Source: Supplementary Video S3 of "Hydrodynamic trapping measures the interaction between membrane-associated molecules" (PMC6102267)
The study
The authors place a micropipette above a supported lipid bilayer on glass and apply negative pressure. The liquid flow exerts a drag force on proteins protruding from the bilayer, and the authors use how the proteins distribute to study interactions between them. There are no cells in the sample.

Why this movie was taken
It is one of the experiments with two differently sized proteins on the same bilayer. The extracellular parts of rat CD2 (smaller, shown red) and human CD45RABC (larger, shown green) are fluorescently labelled and anchored by histidine tags to nickel-chelating lipids in a POPC bilayer. Brighter colour means more of that protein. It is a single two-colour fluorescence view of the bilayer (60x objective). The printed clock runs from 0 s to 1110 s, about 15 s per frame; the printed pressure reads 0 kPa in the first frame and -20 kPa in the last. Scale bar 10 µm. The pipette itself is not labelled in the frames.

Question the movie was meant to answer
How does each of the two proteins distribute on the bilayer over time when suction is applied, and do their distributions differ?

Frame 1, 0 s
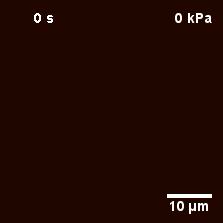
The system is a reconstituted stand-in for a T-cell surface: a fluid POPC bilayer on glass, carrying the extracellular parts of CD2 and CD45RABC, held by their histidine tags on nickel-chelating lipids. With no cytoskeleton or signalling, the proteins can move only by diffusing with their lipid anchors, by being pushed, or by jostling one another. On T cells, CD2 is a compact adhesion receptor and CD45 a much taller phosphatase; from other work, CD45 is excluded from close contacts, where size differences help sort proteins.

Suction should draw liquid inward along the bilayer and drag the protruding proteins toward the point beneath the pipette. Diffusion and crowding oppose that pile-up. The taller CD45RABC should feel more drag, but also takes up more room, so the experiment asks whether the two accumulate together or separate.

At 0 s and 0 kPa, the bilayer shows no enrichment or depletion anywhere, as expected when diffusion has evened out the proteins and no flow biases them. The uniform signal is very faint and mostly in the CD2 channel; CD45RABC is barely detectable, probably because the display is scaled for later accumulation, so relative amounts cannot be judged. One still frame also cannot show that the proteins are mobile.

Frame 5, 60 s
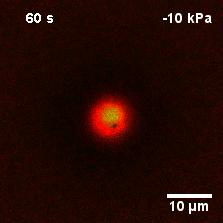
Flow now drags both proteins inward faster than diffusion can spread them back, so they pile up under the pipette. The bilayer stays even through 30 s at 0 kPa; by 45 s, at -10 kPa, a patch about 7 µm wide has formed, and by 60 s it is brighter and about 9 µm wide. The surrounding bilayer has darkened, so the patch is fed by lateral transport, which shows that many of the anchored proteins are mobile.

The two proteins already distribute differently. CD45RABC is concentrated in a core about 4 µm wide, slightly off-centre, while CD2 is brightest around it and dimmer within it. The taller CD45RABC probably feels more drag and takes the centre, sterically crowding CD2 outward. Stronger drag alone could explain the tighter core, but not the CD2 dip. Overlap persists, so sorting is partial. A tiny protein-poor spot beside the core stays in place, perhaps a bilayer defect.

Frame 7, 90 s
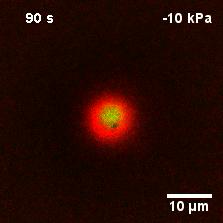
With suction steady at -10 kPa, flow keeps delivering protein and the two species sort further. CD45RABC strengthens in the core, which widens modestly to about 5 µm, while the CD2 contribution there appears to fall even as CD2 spreads outward, taking the whole patch to about 10 µm. CD2 is therefore probably being displaced by CD45RABC rather than just failing to enter: each added tall ectodomain takes up space, and the less strongly dragged CD2 gives way. Dye quenching in a dense core could also dim CD2, so the signal alone does not prove displacement.

The patch gains area at unchanged pressure, as expected if crowding limits how tightly the proteins pack. The ring may be near display saturation, so its peak density cannot be judged. Farther out, the bilayer has dimmed too, so depletion has spread outward as more distant protein is drawn in. The protein-poor spot stays fixed as the core grows around it, consistent with an immobile defect.

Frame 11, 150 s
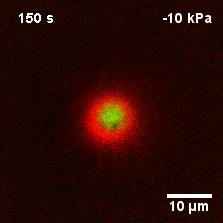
CD45RABC keeps gathering under steady -10 kPa flow and now dominates the centre, while CD2 is held mostly in a surrounding ring. Since 90 s the CD45RABC signal in the trap has nearly doubled and its core has widened from about 4.5 to just over 5 µm at half its peak brightness. From 105 to 135 s its signal is absent, almost certainly because that channel was not recorded: diffusion could not scatter and reassemble a core so abruptly without disturbing the CD2 pattern.

Those moments show CD2 alone, as a ring around a dim centre about where the CD45RABC core lies. The CD2 dip is therefore real in its own signal rather than produced by overlaying the two, which strengthens the case for steric exclusion, although quenching remains possible. CD2 is still clearly present inside, so exclusion is incomplete. CD2 is now collecting more slowly, its excess in the patch growing by only about a quarter since 90 s, so the smaller protein is nearing its limit while the taller one is still arriving. The fixed spot is dark in CD2 alone too, supporting a bilayer defect.

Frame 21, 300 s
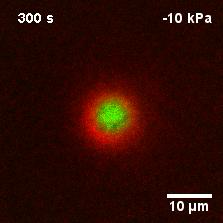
CD45RABC is still accumulating under unchanged -10 kPa suction, so the trap has not reached steady state, and CD2 continues to lose the centre. The CD45RABC signal in the trap grows by about 80% since 150 s and its core widens from just over 5 to just over 6 µm at half its peak brightness, while the CD2 contribution inside it fades. CD45RABC far out keeps falling slightly, as expected if it is being drawn in slowly from increasingly distant bilayer, where bleaching could add to the loss, and its tall ectodomains claim more of the area where drag is strongest.

CD2 responds differently: from about 180 s its excess in the patch declines, its ring dims by about 30% above the surroundings, and its outer edge spreads. As the core expands, CD2 is probably pushed to where the inward flow is weaker, so diffusion spreads it more easily. Photobleaching or loss from the nickel lipids could also dim it, but CD2 in the bilayer just beyond the ring brightens by about 30%, and the total within about 17 µm of the centre holds steady from 210 s, so most of the lost CD2 has probably moved outward. The ring remains uneven, strongest on one side, while CD45RABC overlaps it more on the opposite side, so sorting is still partial. The protein-poor spot persists faintly within the core.

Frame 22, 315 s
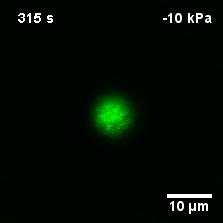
The trap itself has probably not changed. CD2 vanishes from the ring and the distant bilayer alike within 15 s at steady -10 kPa, too fast and too uniform for diffusion, bleaching or unbinding, so its channel was almost certainly not recorded.

What remains is CD45RABC alone, the counterpart of the earlier CD2-only view. CD45RABC is densest in the middle and fades smoothly outward with no central dip, as expected if inward drag on the tall ectodomain is balanced by diffusion and crowding. CD2, seen alone, had the opposite pattern, so the exclusion is one-sided. The surrounding bilayer shows almost no CD45RABC, suggesting that it is far more strongly concentrated than CD2.

Its core is just over 6 µm wide at half its peak brightness, but its faint margin, down to a tenth of the peak, reaches about 10.5 µm across. That margin extends past the crest of the CD2 ring at 300 s, which is about 9 µm across, confirming a graded, partly mixed border, although optical blur softens it too.

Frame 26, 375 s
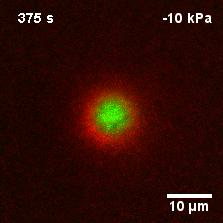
The trap is still drifting toward balance, with the two proteins sorted and CD45RABC still gaining. Between 315 and 375 s at -10 kPa the CD45RABC signal rises by a further tenth or so and its core widens slightly, to about 6.5 µm at half its peak brightness, keeping its centrally peaked profile. It dims everywhere at once at 360 s and recovers by 375 s without changing shape, so this is probably a change in illumination, not protein leaving.

CD2 reappears at 375 s as a diffuse ring around the CD45RABC-dominated core. Its return in the same arrangement, with signal in the distant bilayer too, confirms that its absence was a recording gap. During that gap its ring has lost about a sixth of its height above the surroundings and spread to nearly 15 µm across, as expected if the growing core keeps displacing CD2 into weaker flow. CD2 remains weak inside the core, probably held out by crowding among the tall ectodomains.

The ring is still strongest on the same side, with mixing on the opposite border. Such a lasting imbalance suggests slightly asymmetric flow. Misalignment between channels is unlikely to cause it, because through 300 s the fixed spot lay in nearly the same place in both.

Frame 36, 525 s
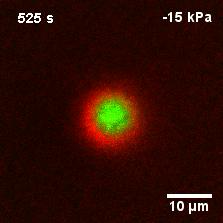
The stronger flow now tips CD2 from loss back to gain and compacts both proteins. Until 495 s, at -10 kPa, the trap keeps drifting: CD45RABC gains about another tenth by 435 s, while the CD2 ring loses about a quarter of its height above the surroundings. By 510 s suction is at -15 kPa, and the response is visible within that first frame. By 525 s the CD2 ring is much brighter with a steeper outer edge, its overall width drawn in from about 16 to 14 µm, and the bilayer just outside is darker. Extra drag probably pulls CD2 in from the diffuse fringe and packs it against the CD45RABC core.

CD45RABC also draws inward: its faint margin shrinks from about 11.5 to 11 µm and the densest area brightens sharply, as expected if existing protein packs tighter under a larger force. Display saturation now hides its peak density. CD2 signal within the core rises by about a fifth, so some CD2 may be forced in too, or the brighter ring blurs inward.

From 450 to 495 s, with CD45RABC evidently not recorded, CD2 alone shows a dim disc about 7.5 µm wide, against about 5 µm in the earlier CD2-only view. The exclusion zone has therefore grown with the core. CD2 is more lopsided than in that view, still denser on the same side.

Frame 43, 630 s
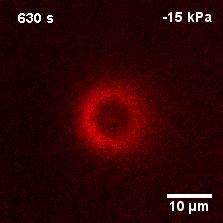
The trap keeps filling at -15 kPa, so the jump seen by 525 s was only the first part of the response. Through 615 s the CD45RABC signal rises by about 16%, its core grows to nearly 7.5 µm at half its displayed peak and its margin spreads back outward to almost 12 µm; because display saturation hides the middle, the true gain may be larger. CD2 in the patch rises by a similar fraction until about 600 s, then levels off. Its ring barely changes in height but its outer edge spreads from about 14 to 15.5 µm, so the softer edge reflects a ring that is widening as CD2 is added outside a core that largely excludes it, not CD2 being lost.

At 630 s CD45RABC is evidently unrecorded again, since the CD2 pattern is undisturbed. CD2 alone forms a continuous ring around a disc about 8 µm wide and roughly half as bright as the ring. Drag should be strongest there, yet CD2 is sparser than around it, which fits steric exclusion by the packed tall ectodomains, with quenching still possible. The disc is nonetheless more than twice as bright as the distant bilayer, so exclusion is partial. The fixed spot is darker than the disc around it, so some CD2 is probably really inside, although blurred light from the ring adds signal.

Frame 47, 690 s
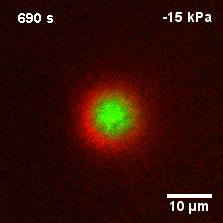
The trap is changing only slowly at steady -15 kPa, with CD2 still largely held out of the CD45RABC core. CD2, the only protein recorded through 675 s, keeps its ring around a dim disc about 8 µm wide that does not fill, while the ring loses only a few percent. In other supported bilayers, lipid-anchored proteins diffuse at around 1 µm²/s when not crowded (PMC5031801), so free CD2 should cross a disc this size in roughly ten seconds. A hole that lasts far longer is probably being actively maintained, most likely by packed CD45RABC ectodomains that the flow keeps pressed together, rather than a leftover of slow mixing; crowding can also slow diffusion about tenfold in such bilayers, which would lengthen the expected time.

CD45RABC reappears at 690 s, centred close to that hole, confirming another recording gap. Its signal is about 6% above that at 615 s, so accumulation continued unseen. Its core, about 7.5 µm at half its displayed peak, nearly matches the CD2 hole, and its fainter margin grades well into the CD2 ring, so the border remains mixed, though blur contributes. CD2 stays strongest on the same side, and the fixed spot remains.

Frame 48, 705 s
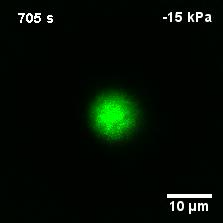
The trap has probably kept the same arrangement at -15 kPa. CD2 disappears from the ring and the distant bilayer together, so its channel again appears not to have been recorded, leaving CD45RABC alone at the higher drag.

CD45RABC still peaks in the middle with no central dip, so the taller protein occupies the very area from which CD2, seen alone, is depleted. Its core is about 7.6 µm wide at half its displayed peak, against just over 6 µm in the CD45RABC-only view at -10 kPa, and its faint margin, down to a tenth, has grown from about 10.5 to 12 µm across. That margin extends past the crest of the CD2 ring seen alone at 675 s, which is about 11 µm across, so the two proteins share a wide, graded border, widened somewhat by blur. Display saturation hides the peak density and slightly inflates the apparent core width.

CD45RABC falls off more steeply on the side where CD2 is strongest and trails farther on the opposite side. This complementary asymmetry suggests that slightly lopsided flow shapes both proteins' distributions, although CD2 packed against one side could also sharpen that border.

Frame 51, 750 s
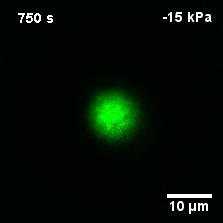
CD45RABC is still gathering slowly at steady -15 kPa, so even four minutes after the pressure rise the trap has not fully settled. Over these 45 s its signal rises by about 5%, its margin brightens a little in nearly every frame, and its faint edge spreads from about 12.2 to 12.7 µm across, while the central peak and the longer tail on one side persist. Saturation hides the centre, so the gain is visible mainly in the unsaturated margin. A slow, steady gain is what continued supply from distant bilayer would give once drag, diffusion and crowding nearly offset one another in the core. It also means that any bleaching is outpaced by fresh protein.

A shape that changes so slowly need not mean still molecules. Individual ectodomains probably keep diffusing on their lipid anchors while drag returns them inward. A jammed core could look similar, although in other trap experiments CD45RABC ectodomains repelled one another and did not aggregate (PMC6170634), which favours a fluid core. CD2 remains unrecorded, so whether its ring is equally stable cannot be judged here.

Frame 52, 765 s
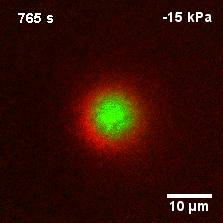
CD2 has kept its place around the CD45RABC core at steady -15 kPa, which answers the question left open at 750 s: its ring is still there and still sorted, not slowly mixing inward. CD2 returns in the ring and the distant bilayer together, so this is again its channel being recorded, not protein arriving. Compared with 690 s, however, the ring has lost about a tenth of its height above the surroundings and spread slightly outward, while the CD45RABC core has grown from about 7.6 to 7.9 µm at half its displayed peak. CD45RABC is therefore slowly gaining ground, and CD2 is probably being moved outward; the bilayer just beyond the ring is slightly brighter in CD2, which favours this over bleaching alone.

CD45RABC keeps the same centrally peaked profile with CD2 restored. CD2 signal inside the core is less than half that in the ring, although drag should be strongest there, yet it remains above the distant bilayer, so exclusion is still partial, with blur contributing. CD2 is still strongest on the same side, while the opposite border is more mixed, so the asymmetry also persists, as expected from off-centre flow and not a passing fluctuation.

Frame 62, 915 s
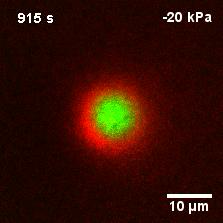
Stronger flow again shifts the balance toward accumulation and compacts both proteins at once. At 795 s, the first frame at -20 kPa, the CD2 ring has already brightened; by about 825 s its crest is at its highest, and its excess in the patch goes on rising until about 855 s, to roughly a third above that at 780 s. Its outer edge then softens and its crest falls slightly by 915 s, though it stays brighter than at 765 s. As after the step to -15 kPa, CD2 in the ring first packs inward and then spreads, so it is still mobile and its density is set by drag against diffusion and crowding.

CD45RABC draws in as well: by 810 s its margin has shrunk from about 12.8 to 12.2 µm and its brightest area has grown by about 70%. That prompt compaction means the protein in the margin is mobile, not jammed. CD45RABC then keeps arriving, so that by 915 s its signal is about a tenth higher, its core about 8.4 µm wide at half its displayed peak and its margin as wide as before, with saturation hiding the central density.

Doubling the initial suction has not forced the two to mix. CD2 signal inside the core rises, but only in proportion to the ring, so either a little more CD2 enters or the brighter ring blurs inward. The ring's lopsidedness persists.

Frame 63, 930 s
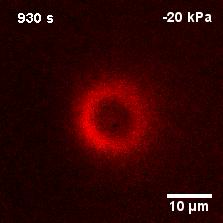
The trap itself has probably not changed at -20 kPa. CD45RABC disappears within 15 s while CD2 keeps its pattern, so this is another gap in recording CD45RABC, and it gives a direct look at CD2 under the strongest drag.

CD2 still forms a continuous ring around a disc about half as bright as the ring. The disc remains more than twice as bright as the distant bilayer, so CD2 is depleted in the core only relative to the ring, and some of that light is blur. Above the distant bilayer, the disc holds about a third of the ring's signal, much as at -10 and -15 kPa but well below the 60% or so in the first CD2-only view. Doubling the suction has therefore not undone the sorting, though quenching is still not ruled out. The disc is now about 8.5 µm wide, against about 8 µm at -15 kPa, so the excluded area has probably grown slightly as CD45RABC accumulated.

CD2 stays densest on the same side and is clearly present opposite, where CD45RABC overlapped and partly hid it. Its unevenness has grown: above the distant bilayer, the densest side is now nearly twice the sparsest, against about 1.2 times in the first CD2-only view. The fixed spot is poor in CD2 here and dim in CD45RABC at 915 s, as expected for a defect that holds little of either protein.

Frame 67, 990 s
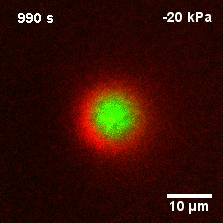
At -20 kPa the trap is now changing only slowly, and CD45RABC still holds the area that CD2 cannot fill. CD2, the only protein recorded through 975 s, keeps its ring around a disc that does not fill in and instead widens slightly, from about 8.5 to 9 µm. Three minutes after the pressure rise CD2 has therefore not worked its way in, so the sorting is not just a lag before mixing. The ring's crest dims slightly while the total CD2 excess falls by only about 2%, so the crest is mainly broadening, with room for a little bleaching.

CD45RABC reappears at 990 s, centred close to the disc, confirming the recording gap. Its core, about 8.5 µm wide at half its displayed peak, matches the CD2-poor disc, while its faint margin, about 13 µm across, reaches past the crest of the ring, so the border stays partly mixed under the strongest drag, with blur contributing. Its signal is slightly higher than at 915 s, so it is still accumulating slowly. CD2 remains densest on the same side, and CD45RABC overlaps it more on the opposite side. The core is dimmer near the fixed CD2-poor spot, again consistent with a bilayer defect.

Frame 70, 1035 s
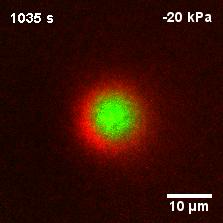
The trap is close to balance at -20 kPa, with CD45RABC in the centre and CD2 around it, but a slow exchange of ground continues. Over these 45 s the CD45RABC signal rises by a few percent, its core creeping just past 8.6 µm at half its displayed peak, while the CD2 excess falls by about 2% and its ring's crest dips slightly. The changes are small, but they run in the same direction as those after the previous pressure step: CD45RABC keeps arriving and CD2 is slowly displaced or bleached. Inward drag on CD2 is probably almost matched by crowding at the CD45RABC border and by diffusion outward. The ring keeps its soft outer edge and denser side.

CD45RABC keeps the same mottled pattern within the core from frame to frame, including the dim area near the fixed spot, so this unevenness is not random noise. A fixed feature of the bilayer or glass, such as the defect, could cause it by leaving less room for tall ectodomains, although uneven illumination could also contribute.

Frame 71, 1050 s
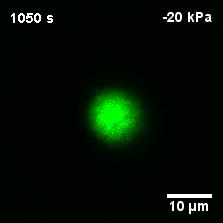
The trap has probably not changed at -20 kPa. CD2 vanishes from the ring and the distant bilayer together within 15 s, so its channel again appears unrecorded, leaving a direct look at CD45RABC under the strongest drag.

CD45RABC still peaks centrally with no dip, filling the area where CD2, seen alone, is depleted at this pressure. Its core is about 8.7 µm wide at half its displayed peak and its faint margin about 13.5 µm across, against about 7.6 and 12 µm in the CD45RABC-only view at -15 kPa, so it has kept gaining area although the force pressing it together is larger. The likely reason is that more protein has arrived than the extra force could compact, as crowding would predict, with saturation hiding the centre. The margin extends past the crest of the CD2 ring seen at 1035 s, but not to its outer edge.

CD45RABC still falls off more steeply on the CD2-rich side and trails farther opposite. The faint margin is centred about 0.6 µm from the densest part, nearly twice the offset in the CD45RABC-only view at -10 kPa, so the lopsidedness has grown in its own signal. The core shows the same mottling as at 1035 s, as expected for a fixed local unevenness.

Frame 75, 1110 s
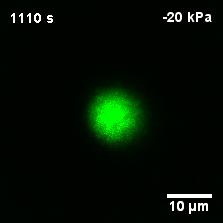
CD45RABC is still gaining very slowly under steady -20 kPa suction, so the trap approaches balance but has not quite reached it when the movie ends. Over these 60 s its signal rises by about 3%, its margin brightens slightly in every frame, and its faint edge spreads from about 13.5 to 13.8 µm across. Inward drag, crowding and diffusion therefore nearly offset one another, with a trickle of CD45RABC still arriving from the bilayer around it, while saturation hides what happens in the centre. The central peak and the longer tail on one side remain.

The densest area keeps the same irregular outline and mottling, indented on the trailing side, so the unevenness is stable over this minute, perhaps from the fixed defect or from locally sparse packing.

CD2 is unrecorded, so its final ring cannot be checked. The movie ends with suction still on, leaving open whether the sorting reverses here and whether the core is fluid or jammed.

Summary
CD2 and CD45RABC ectodomains, anchored to lipids in a fluid bilayer, spread evenly until suction-driven flow drags them inward against diffusion and crowding. At 0 kPa both look uniform through 30 s. By 45 s, at -10 kPa, they have gathered beneath the presumed pipette, and by 60 s CD45RABC holds a core about 4 µm wide with CD2 brightest around it. The two then follow different courses. CD45RABC keeps accumulating at every pressure, ever more slowly, its core widening to just over 6 µm by 300 s and nearly 9 µm by 1110 s at half its displayed peak, while its signal in the surrounding bilayer falls. CD2 peaks by about 180 s, then drifts outward as the core and the CD2-poor area grow. At the steps to -15 kPa (seen by 510 s) and -20 kPa (by 795 s) both proteins draw inward promptly; CD2 in the patch rises for one to two minutes and then declines slowly, while CD45RABC continues to gain. Probably CD45RABC feels more drag, takes the centre and sterically displaces CD2. One channel is intermittently missing, almost certainly unrecorded, which reveals each protein alone. Suction is never released, and the trap approaches but does not quite reach steady state.

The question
Both proteins accumulate under suction, but their distributions clearly differ. CD45RABC peaks centrally and fades outward, as seen alone at 315 s (-10 kPa) and 1110 s (-20 kPa). CD2 forms a ring around a depleted disc, seen alone from 105 to 135 s and at 930 s, when the disc is about half as bright as the ring but still more than twice as bright as distant bilayer. The combined view at 690 s shows the core inside the ring with a graded, overlapping border, so sorting is partial. The movie answers how they distribute clearly, from the uniform start at 0 s, but why only partly: steric exclusion fits best, and in other trap work larger molecules feel more drag and CD45RABC ectodomains repel one another (PMC6170634). Quenching, blur, display saturation and the lack of a CD2-only control leave the mechanism and true densities unproven.

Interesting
First, CD2 gains quickly at each pressure, then its ring broadens and loses protein while CD45RABC goes on arriving. Slow CD45RABC supply from distant bilayer probably pushes CD2 back toward weaker flow. I am confident of the pattern and moderately so of the cause: from 210 to 435 s the patch loses CD2 while the total within about 17 µm hardly changes, which favours redistribution over bleaching. Repeating the steps with CD2 alone, at matched light exposure, would test this.

Second, the CD2-poor disc persists for minutes, although free CD2 should cross it in roughly ten seconds. Packed CD45RABC may actively exclude CD2. The core is more likely fluid than jammed, because its margin contracts promptly at each step and such ectodomains did not aggregate in other trap work (PMC6170634). In another movie of this study, a trapped patch shrank within 15 s of reduced suction and was gone after suction ended, but it does not show this two-protein sorting. Photobleaching recovery within the core, followed by releasing suction, would settle this; fluorescence lifetime would check quenching.

Third, CD2 stays densest on one side, where CD45RABC falls off steeply, while CD45RABC trails farther opposite, and this lopsidedness grows as protein accumulates. I am fairly sure it is real, because each protein shows it alone and the fixed spot lines up in both channels. Off-centre flow could cause it; rotating or recentring the pipette, with tracer beads to map the flow, would test that.

